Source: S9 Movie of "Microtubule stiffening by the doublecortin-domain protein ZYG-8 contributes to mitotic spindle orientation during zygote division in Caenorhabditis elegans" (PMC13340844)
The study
The authors use live and fixed imaging of the one-cell Caenorhabditis elegans embryo to ask what the microtubule-binding doublecortin-family protein ZYG-8 does to microtubules and to mitotic spindle positioning. They lower its level by RNAi feeding, overexpress it, or use a temperature-sensitive mutant.

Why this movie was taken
It is the control for zyg-8(RNAi) embryos filmed in the same way. The worms were fed bacteria carrying the empty plasmid L4440. One live embryo, dissected and mounted on an agarose pad, is filmed during its first division. Single grey channel: GFP::TBB-2 (beta-tubulin) labels microtubules, both those of the spindle and the astral ones, which emanate from the centrosomes. Super-resolved confocal imaging (Nikon AX with NSPARC detector) at the spindle plane; microtubules can move out of this plane. The methods give 1.989 s per frame and 0.115 µm per pixel for this experiment; playback is 10 times accelerated. No clock or scale bar is visible in the two frames checked.

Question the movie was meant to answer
What shapes do astral microtubules take, and how do they and the spindle behave over time, in a control dividing zygote?

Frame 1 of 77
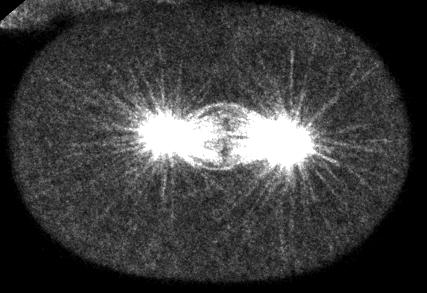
This is a one-cell worm embryo whose spindle must both segregate chromosomes and set where the cell will divide. Two centrosomes nucleate microtubules: inward ones build the spindle around the chromosomes, while astral ones grow toward the cortex. From other work, cortical dynein, anchored by GPR-1/2 and LIN-5, pulls on astral microtubules more strongly at the posterior, drawing the spindle off-centre and rocking it in anaphase, while microtubules growing against the cortex can also push back and help centre it. How rigid and long-lived these filaments are therefore affects how force reaches the poles. ZYG-8 is suspected to influence this; here it is intact, so the embryo supplies the baseline for astral shape and spindle movement.

The cell is now probably in metaphase or just before anaphase. GFP::TBB-2 fills two spindle halves that face each other across a narrow tubulin-poor band, where the unlabelled chromosomes probably sit unseparated, and microtubule bundles arch around it. The spindle lies nearly along the long axis, slightly closer to one end, presumably the posterior. Astral microtubules radiate mostly straight, a few nearly reaching the cortex; those ending abruptly may be short or may leave the focal plane.

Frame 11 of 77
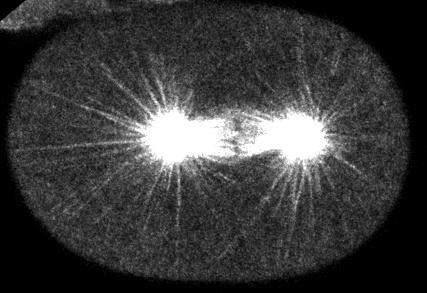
The spindle is still in metaphase or close to anaphase onset, but it is being moved as a unit toward the presumed posterior. Over about 20 s both poles shift that way, mostly in the second half, while a single tubulin-poor band persists between the half-spindles, so the chromosomes have probably not separated. Pole spacing grows only slightly. The posterior pole also swings briefly across the cell axis and then partly returns, leaving the spindle nearly level. Stronger posterior dynein pulling would explain the net shift, and such a swing could reflect uneven pulling on the two sides, though force is not measured here.

The bundles arching around the chromosomes flatten and largely vanish; they may have depolymerised, been drawn into the spindle, or left the focal plane as it tilted. Astral microtubules stay mostly straight, and one from the anterior aster now nearly reaches the cortex. Which filaments are visible changes within seconds, consistent with fast growth and shrinkage plus movement through the plane.

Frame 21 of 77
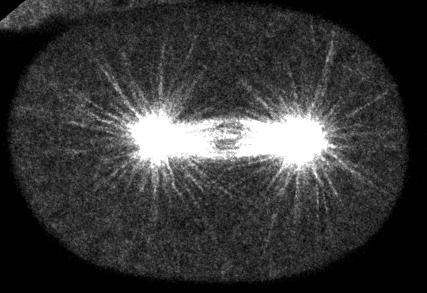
The spindle has probably entered anaphase, and it rocks as it lengthens. The posterior pole swings across the cell axis for about 8 s, tilting the spindle around a single narrow tubulin-poor band; it then returns past its starting line and has just turned again. Pole spacing grows fairly steadily, by about 8% over the interval. In the last 8 s both poles also move back toward the anterior, by a little over 1 µm, so the earlier posterior shift is partly undone; net pull along the cell axis is evidently not constant. Over the same last seconds the band widens, from about 1.5 to 3 µm, into tubulin-poor patches crossed by microtubule bundles, as expected if the chromosomes are parting and a central spindle is forming, though they are unlabelled.

In other work, cortical pulling drives much of this elongation, while the central spindle limits it. Arching bundles reappear during the tilt, favouring movement through the plane over simple loss. Astral microtubules stay mostly straight; a few near the posterior pole curve gently, and one comes close to the posterior cortex.

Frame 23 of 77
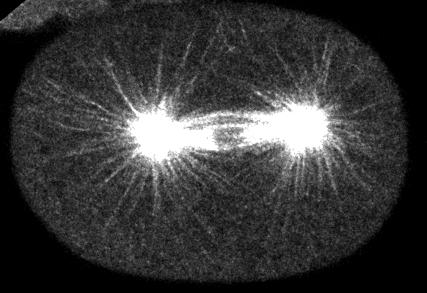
The spindle continues its new rocking swing, with its posterior pole carried steadily across the cell axis over about 4 s, by nearly a tenth of the pole spacing. The anterior pole hardly moves, so the spindle tilts more than it shifts, and the poles separate by only about 4%. Stronger posterior pulling on one side would produce this, though reduced resistance on the other side could too.

Between the half-spindles, the bundled patches give way to one clear tubulin-poor gap, while microtubule bundles bow along the side toward which the posterior pole swings. The tilt may bring a different part of the spindle into focus and so change which bundles show. The gap itself, however, keeps widening to more than 3 µm, about twice the metaphase band, through both the previous swing and this one; that favours separating chromosomes over a passing focus effect.

On that same side, a straight posterior astral microtubule stays visible as its pole approaches its tip; if it is one filament, it is shortening. Most astral microtubules remain straight, but one anterior filament bends gently, and short, angled pieces appear near the lateral cortex, perhaps parts of filaments entering the focal plane.

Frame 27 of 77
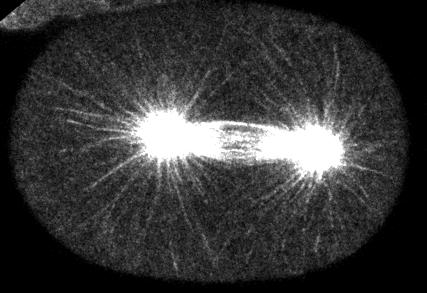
The spindle reverses its rocking swing: its posterior pole slows to a turning point, then moves back across the cell axis faster and faster, ending on the other side. Over about 8 s it crosses by more than a tenth of the pole spacing, while the anterior pole barely moves sideways. The posterior pole also advances clearly toward the posterior, the anterior pole much less, so the spindle lengthens by about 8%, one of its fastest bouts of elongation so far. Alternating dominance of cortical pulling on the two sides could cause the reversal, perhaps helped by restoring forces from astral microtubules, while net pull along the cell axis separates the poles.

The tubulin-poor gap widens to about 4 µm, and several parallel bundles now span it. This again favours anaphase with a forming central spindle, although part of the change may be the spindle tilting back into focus.

A long anterior astral microtubule, or a succession of them along one path, stays visible for several seconds, nearly reaching the lateral cortex. Most astral microtubules remain straight; a few curve gently, including one on the side the posterior pole is leaving, possibly under drag or cortical contact.

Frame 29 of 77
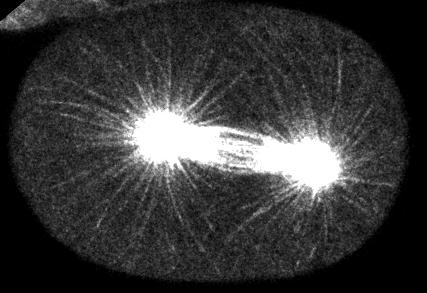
The spindle carries on with the same rocking stroke, but its posterior pole is now slowing toward a turning point. That pole crosses the cell axis by about 6% of the pole spacing in the first 2 s and less than 4% in the next 2 s, while the anterior pole barely shifts and the spacing stays almost constant, so the spindle pivots without measurably lengthening. Weakening pull toward the leading side, or resistance that grows as the pole nears the lateral cortex, would explain this; the posterior aster's short tubulin point facing that way may be microtubules under tension, but could be just a dense bundle.

Several parallel bundles still cross the tubulin-poor gap as it tilts, which makes a forming central spindle more likely than a passing focus effect. The outer bundle on the trailing side stays bowed.

A nearly straight posterior astral microtubule persists on the trailing side as its pole moves away; if it is one filament, it has probably grown. Another nearly reaches the posterior cortex. Most remain straight, though an anterior one arcs smoothly and a streak on the leading side looks slightly wavy, possibly overlapping filaments.

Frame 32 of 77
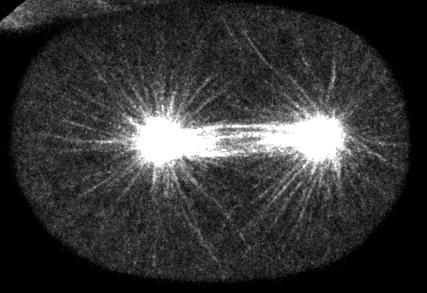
The cortex now drives a fast return stroke of the rocking spindle. The posterior pole pauses for about 2 s at its turning point, then sweeps back across the cell axis over the next 4 s, by about a sixth of the pole spacing. The anterior pole drifts slightly the opposite way, so the spindle pivots to nearly level. Pulling has probably shifted to the opposite side, perhaps aided by elastic restoring forces. The posterior aster's tubulin point fades after the reversal, fitting tension-bearing microtubules, though focus could explain that too.

The poles separate by only about 1%. Microtubule bundles between them nevertheless look longer and better resolved as dense half-spindle tubulin thins and the gap opens. This fits anaphase with a central spindle, but the spindle is also returning through the focal plane, which changes how much of the half-spindles shows.

On the new leading side, a long, gently curved posterior microtubule nearly reaches the lateral cortex, and a shorter one persists with a slight bend. On the trailing side, posterior astral microtubules remain mostly straight, so even this fast stroke causes no obvious widespread buckling.

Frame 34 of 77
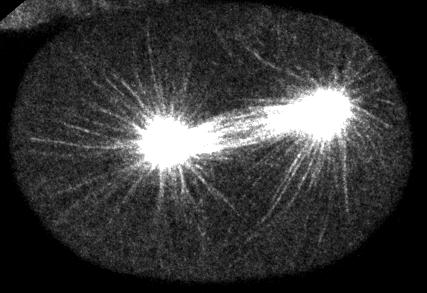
The cortex keeps pulling the spindle through the same stroke. Over about 4 s the posterior pole sweeps onward by roughly a sixth of the pole spacing, somewhat slower in the second half. The anterior pole barely moves sideways, so the spindle pivots again, lengthening by only about 2%. Slowing as the pole nears the lateral cortex would fit weakening pull or growing resistance.

On the leading side, a posterior astral microtubule now shows a clear bend along its path toward the cortex. It could be the previously long, gently curved one, bent by its advancing pole, by cortical contact or by drag, but its identity is uncertain. On the trailing side, several long microtubules stay straight or gently curved; one near the posterior end lengthens visibly, suggesting growth as its pole departs, or entry into focus.

Parallel bundles still link the half-spindles while dense posterior tubulin spreads inward again, so focus strongly affects how much of that half-spindle is seen.

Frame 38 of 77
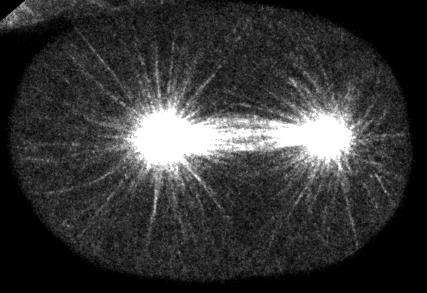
The cortical forces on the spindle reverse again. The posterior pole drifts slightly further, stalls at its turning point for about 2 s, then sweeps back across the cell axis by roughly a sixth of the pole spacing over the next 4 s. The anterior pole drifts slightly the opposite way, leaving the spindle nearly level with no clear net lengthening. Alternating pulling, perhaps with restoring pushes, could produce this stall and rapid return.

The posterior half-spindle's dense tubulin narrows again as the spindle levels, exposing parallel bundles. Because this recurs with the stroke, focus probably contributes, though the bundles' persistence still supports anaphase.

On the leading side, a nearly straight posterior microtubule comes to reach close to the cortex; if it is one filament, it has grown without obvious buckling. On the trailing side, the previously bent filament is lost from view, while another arches over the spindle, perhaps bent as its pole moves away. Around the anterior aster, a long straight filament persists toward the cortex and another curves gently.

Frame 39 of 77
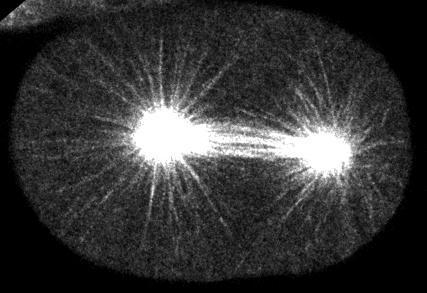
The cortex keeps pulling the spindle through the same return stroke, which has not yet begun to slow. In about 2 s the posterior pole crosses the cell axis by nearly a tenth of the pole spacing, at least as fast as before, while the anterior pole edges the opposite way. The spindle therefore tilts past level, with almost no elongation. Sustained pulling on the leading side probably carries it beyond any centring position, since passive recoil alone should weaken there.

The parallel bundles tilt with the poles and still bridge them, as expected for a mechanically coupled anaphase spindle.

On the leading side, the straight posterior microtubule that neared the cortex is no longer clear; it may have shrunk or left focus. Another stays straight, with faint segments continuing its line toward the lateral cortex. On the trailing side, the arching filament gives way to a straighter one, so that bend was brief or it is a different filament. A long, nearly straight one becomes clearer there, and anterior microtubules also remain mostly straight.

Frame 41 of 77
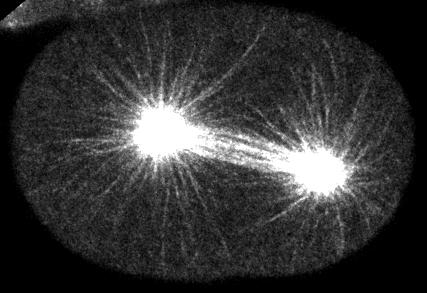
The spindle continues the stroke past level, but its posterior pole is now slowing. The pole crosses the axis by a little over a tenth of the pole spacing in about 4 s, more in the first half than the second. Pole spacing hardly changes, so the spindle pivots near its almost stationary anterior pole. Net pull toward the leading cortex is probably weakening, or resistance is rising, as before earlier reversals. The interpolar bundles bow toward the trailing side, suggesting that they bend as the pole is displaced.

A leading-side posterior microtubule swings to a shallower angle as its pole advances. It bends gently midway, then looks straight again; if it is one filament, it recovers within seconds, fitting an elastic response to drag or cortical contact. An anterior microtubule extends steadily toward the lateral cortex by about a tenth of the embryo's length, with its outer part curving gently. Its visible tip advances at about 1.2 µm/s, faster than the 0.7 µm/s growth reported for these embryos (PMC3732258), so entry into focus probably adds to real growth.

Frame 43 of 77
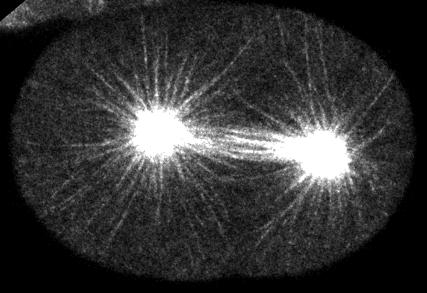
The cortical forces on the spindle have reversed again, as the slowing suggested. The posterior pole barely leaves its turning point in the first 2 s, then sweeps back across the cell axis by nearly a tenth of the pole spacing in the next 2 s. The anterior pole hardly moves, so the spindle pivots with almost no lengthening. A build-up of net pull toward the new leading side would fit this slow start, with restoring forces possibly helping.

The bundles between the poles lose their one-sided bow as the spindle levels, consistent with elastic recovery, although refocusing may contribute.

On the leading side, several long posterior microtubules now run almost straight toward the lateral cortex, and one reaches its posterior part. A gentle bend seen there midway is no longer evident. On the trailing side, a thin arc below the spindle spans the gap between the two asters, so it may be one curved filament or an anterior and a posterior one that meet. A straighter one there appears to lengthen and steepen as its pole departs. The long anterior microtubule stops extending, its visible tip retreating slightly and its outer curve straightening, through shrinkage or movement out of focus.

The trailing lateral cortex shows a first shallow indentation, about half a micrometre deep, just posterior to mid-cell, possibly the start of furrowing.

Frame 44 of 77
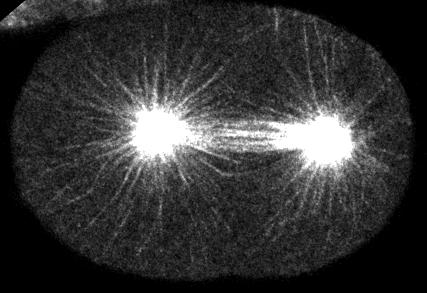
The cortex keeps driving the return stroke at full speed: in about 2 s the posterior pole crosses the axis by nearly another tenth of the pole spacing, bringing the spindle nearly level. The anterior pole hardly moves and spacing barely grows, so this is again a pivot. The interpolar bundles now run straight and parallel, fitting release of their bend.

On the trailing side, the thin arc sharpens into an angle: an anterior microtubule runs straight to a corner beneath the spindle, and a fainter limb continues from there toward the posterior aster. This may be one sharply bent filament, but an anterior and a posterior microtubule meeting at the corner would look the same. Other anterior microtubules curve or look slightly kinked, perhaps from drag or cortical contact, so bending is not confined to the swinging pole. On the posterior trailing side, the long straight filament breaks into faint segments, probably by leaving focus. The long anterior microtubule visibly shortens by roughly a tenth of the embryo's length, which is fast enough that defocus probably adds to any shrinkage.

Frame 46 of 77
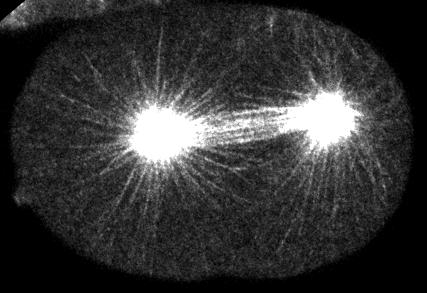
The cortex carries the spindle past level, and its stroke is starting to slow. The posterior pole crosses the axis by about 8% of the pole spacing in the first 2 s, then about 5% in the next 2 s. The anterior pole edges slightly the opposite way and pole spacing stays constant, so the tilted parallel bundles still couple a pivoting spindle.

The slowing coincides with bending on the leading side. There, posterior microtubules that ran nearly straight toward the lateral cortex become wavy and kinked within 2 s, then appear as fainter, broken segments. This suggests compression between the advancing pole and the cortex, followed by shrinkage or loss of focus. Such buckled filaments could add a little resistance, though weakening pull would also slow the pole. Trailing-side microtubules stay mostly straight, as expected if they are not compressed.

A small tubulin-containing protrusion appears at the anterior lateral edge, possibly a bleb or a polar body entering focus.

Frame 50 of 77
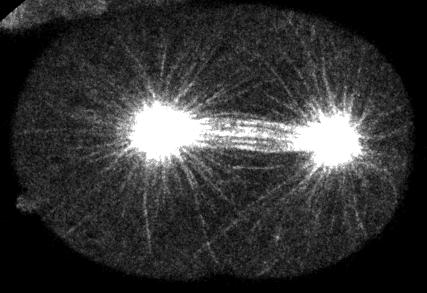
The spindle's rocking reverses once more, but the return stroke is slower. The posterior pole creeps slightly further for about 2 s, then moves back across the cell axis over about 6 s, slowly at first. It covers about a seventh of the pole spacing, at about two-thirds of the peak speed of earlier strokes (0.6 against 0.9 µm/s). The anterior pole barely moves and spacing grows by only about 2%. Weaker pulling or more resistance could explain this, and one slow stroke does not prove damping.

The interpolar bundles straighten as the spindle levels, then bow toward the trailing side, again suggesting elastic bending.

A long posterior microtubule on the leading side appears to extend past mid-cell while staying almost straight; its fastest jump probably includes entry into focus. Near the posterior cortex one filament curves strongly, as expected if it is deflected by the cortex. Under the spindle, the angled structure now clearly has two limbs, one from each aster, meeting at a bright corner. The corner stays in place while the posterior limb swings with its pole, until only a straight segment about 5 µm long, parallel to the spindle, remains distinct. An overlap between filaments of the two asters explains this better than one bent filament, though the link is not labelled.

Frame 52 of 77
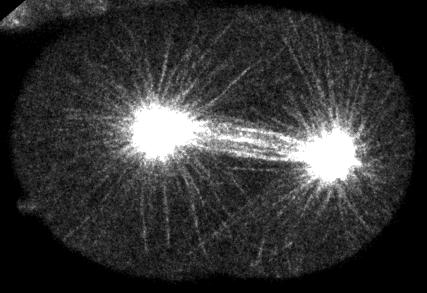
The cortex carries the slow stroke past level, but without the acceleration seen earlier; the posterior pole is already slowing. It crosses the axis by nearly 5% of the pole spacing in the first 2 s and less than 4% in the next, while the anterior pole stays nearly still and the spacing is unchanged, so the spindle only pivots. The bundles between the poles remain bowed toward the trailing side. Slowing this close to level fits reduced net pull or higher drag, but does not yet establish damping.

On the trailing side, several posterior microtubules become longer and run straight nearly to the lateral cortex, consistent with growth as their pole departs, or entry into focus. On the leading side, the long posterior microtubule fades into faint segments, while short, obliquely angled pieces near the cortex may be bent ends. The straight segment beneath the spindle stays put as the spindle approaches and its posterior end nears the aster, as expected of a link held between the asters rather than carried by one pole.

The shallow notch in the leading lateral cortex has deepened to about 1 µm. It lies some 2.5 µm anterior to the spindle midpoint, though just posterior to mid-cell, and probably marks early furrowing.

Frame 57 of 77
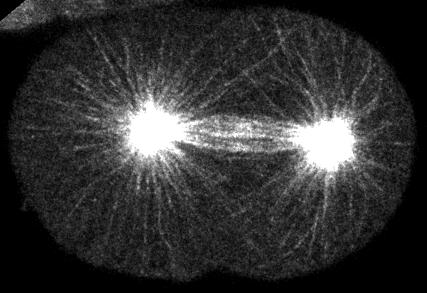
The spindle's rocking looks increasingly damped, while the cell begins to cleave. The posterior pole stalls at its turning point for about 4 s, then returns across the cell axis at only about 2.5% of the pole spacing per 2 s, less than a third of earlier peak speed. Two successive slow strokes strengthen the case for declining net pull or rising resistance. The anterior pole edges toward its own end, but pole spacing grows by only about 1%, so elongation is nearly over as rocking weakens, as expected if both depend on the same cortical pulling.

The notch in the now trailing lateral cortex deepens to about 1.5 µm, supporting an early, one-sided furrow that still lies about 2 µm anterior to the spindle midpoint. The central spindle straightens and broadens as it levels, its bundles becoming less distinct.

A nearly straight anterior microtubule, or several along one path, spans the equatorial region and crosses a posterior one near the leading cortex, so the asters overlap there. Several posterior filaments now curve gently on both sides, so advancing-pole compression alone cannot explain the bending.

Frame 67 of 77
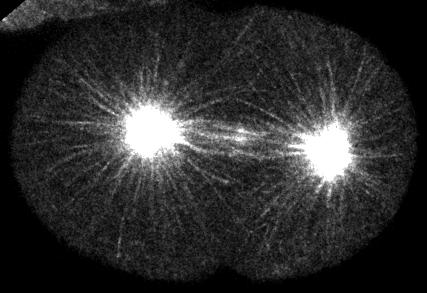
The cell is moving from rocking its spindle to cleaving itself. The posterior pole turns after about 4 s, then drifts back across the cell axis by only about 7% of the pole spacing over the next 16 s. That is much slower than any earlier stroke and now makes damping convincing. The anterior pole meanwhile drifts about 4% of the spacing each way, opposite to the posterior one, so the residual rocking is shared by both poles. Pole spacing is essentially unchanged, so elongation has reached at least a pause; lower net cortical pull would explain both, as would higher resistance.

The central spindle resolves into fewer, thinner bundles, and small dense tubulin foci appear midway between the poles. These are probably antiparallel overlaps compacting into the midzone, which in other work helps signal furrow ingression.

The furrow narrows and deepens to about 2 µm, and a shallow indentation appears in the opposite cortex, so ingression is becoming two-sided, though still unequal.

Near the equator, an anterior microtubule and a posterior one meet above the spindle in a shallow peak, which moves about 2.5 µm toward the spindle over some 16 s. Crossing filaments that progressively align would do this, though they may be replaced in between. Bending therefore occurs without rapid pole motion, while most astral microtubules stay nearly straight.

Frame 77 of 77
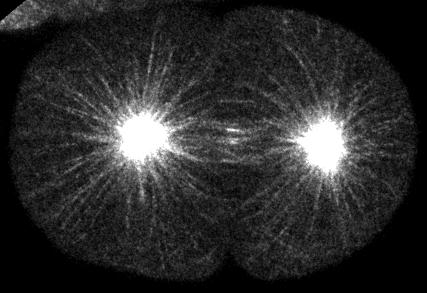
The cell now turns from moving its spindle to cleaving beside it. Over about 20 s the poles drift slowly toward level without another rocking stroke, and their spacing hardly changes, so net cortical pulling is probably low or nearly balanced. Both poles also drift about 0.7 µm anteriorly, which brings the midzone nearly into line with the furrow. The posterior centrosomal tubulin becomes stretched across the cell axis, while the anterior does not, so lateral pulling may persist in balance; in other work microtubule pulling flattens the posterior centrosome in telophase (PMC13643532).

The midzone matures: broad, diffuse tubulin between the poles resolves into short, dense bars midway, while the bundles flanking them fade. This fits compaction of antiparallel overlaps and loss of microtubules nearer the poles, although focus affects which bundles show. The peaked filaments above the spindle smooth into an arc, then into a straight segment parallel to the spindle that persists for about 12 s; a similar one forms briefly below. These are probably overlaps between the two asters.

Both furrows deepen, still unequally, just posterior to the cell's centre, which would leave a larger anterior daughter.

Astral microtubules remain mostly straight; one anterior path toward the lateral cortex persists for about 10 s, while posterior ones curve gently. In this control, bending is mostly local and often transient, and it occurs even without rapid rocking.

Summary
This control zygote positions its spindle through forces between its asters and cortex, then cleaves beside it. The spindle began in metaphase or near anaphase onset (frame 1, 0 s) and shifted posteriorly by about 20 s, with only small swings. It probably entered anaphase around 34–38 s, when the chromosome band began to widen steadily, although the chromosomes are unlabelled. From about 40 to 90 s the posterior pole swept repeatedly across the cell axis with a period of about 24 s, by roughly a sixth of the pole spacing within about 4 s at its fastest (0.9 µm/s), while the anterior pole barely moved sideways. Alternating cortical dynein pulling, known from other work, would explain this; force was not measured here. Strokes slowed after about 90 s and were clearly damped by 131 s. Pole spacing grew by about 40% (14 to 20 µm), nearly all before 97 s. A shallow indentation appeared in one lateral cortex by about 84 s, became a two-sided furrow by 131 s, and deepened to the end (151 s) while bundled tubulin condensed into a midzone.

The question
The movie answers this partly. Control astral microtubules are mostly straight or gently curved (frames 1, 29, 39, 77). Sharper bends are local and often brief: one posterior filament bends during a stroke (frame 34), and several leading-side filaments look kinked (frames 45–46). An angled structure under the spindle (frames 44–49) is more likely two filaments meeting than one bent one. Curvature also occurs during slow movement (frames 57–77), so rapid rocking is not required. Visible filaments change within seconds, and some paths persist for about 10 s. True lengths, lifetimes and individual identities remain uncertain because microtubules leave the plane. In the paired zyg-8(RNAi) movie the posterior pole swings about as far, but the period is longer (about 17 against 12 frames) and the anterior pole swings nearly four times farther. With one embryo each, this suggests what to test and cannot show what ZYG-8 does.

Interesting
1. The posterior centrosomal tubulin, round until about frame 63, stretches across the cell axis by frames 70–77, while the anterior does not. Microtubule pulling is known to flatten the posterior centrosome in telophase (PMC13643532); here it happens after rocking has died down, favouring balanced over absent force. Moderate confidence; saturation obscures the shape. Test: cut one side by laser, or deplete GPR-1/2, while imaging an untagged-equivalent scaffold marker.

2. The furrow starts on one side, as is usual in this cell (PMC12013513), about 2 µm anterior to the spindle midpoint (frames 46–57). Later the spindle drifts anteriorly and the furrow slightly posteriorly until midzone and furrow nearly align (frame 77). Asters may set the initial site and the midzone join later. Moderate confidence; one embryo, one plane. Test: image myosin and midzone markers in three dimensions, then sever the midzone.

3. Filaments from the two asters repeatedly meet beside the spindle at an angle and give way to a straight segment parallel to it (below, frames 43–53; above, frames 59–77; below again, frames 66–74). They may zip into antiparallel bridges that also resist rocking. Low to moderate confidence. Test: co-image SPD-1 and microtubule plus ends.

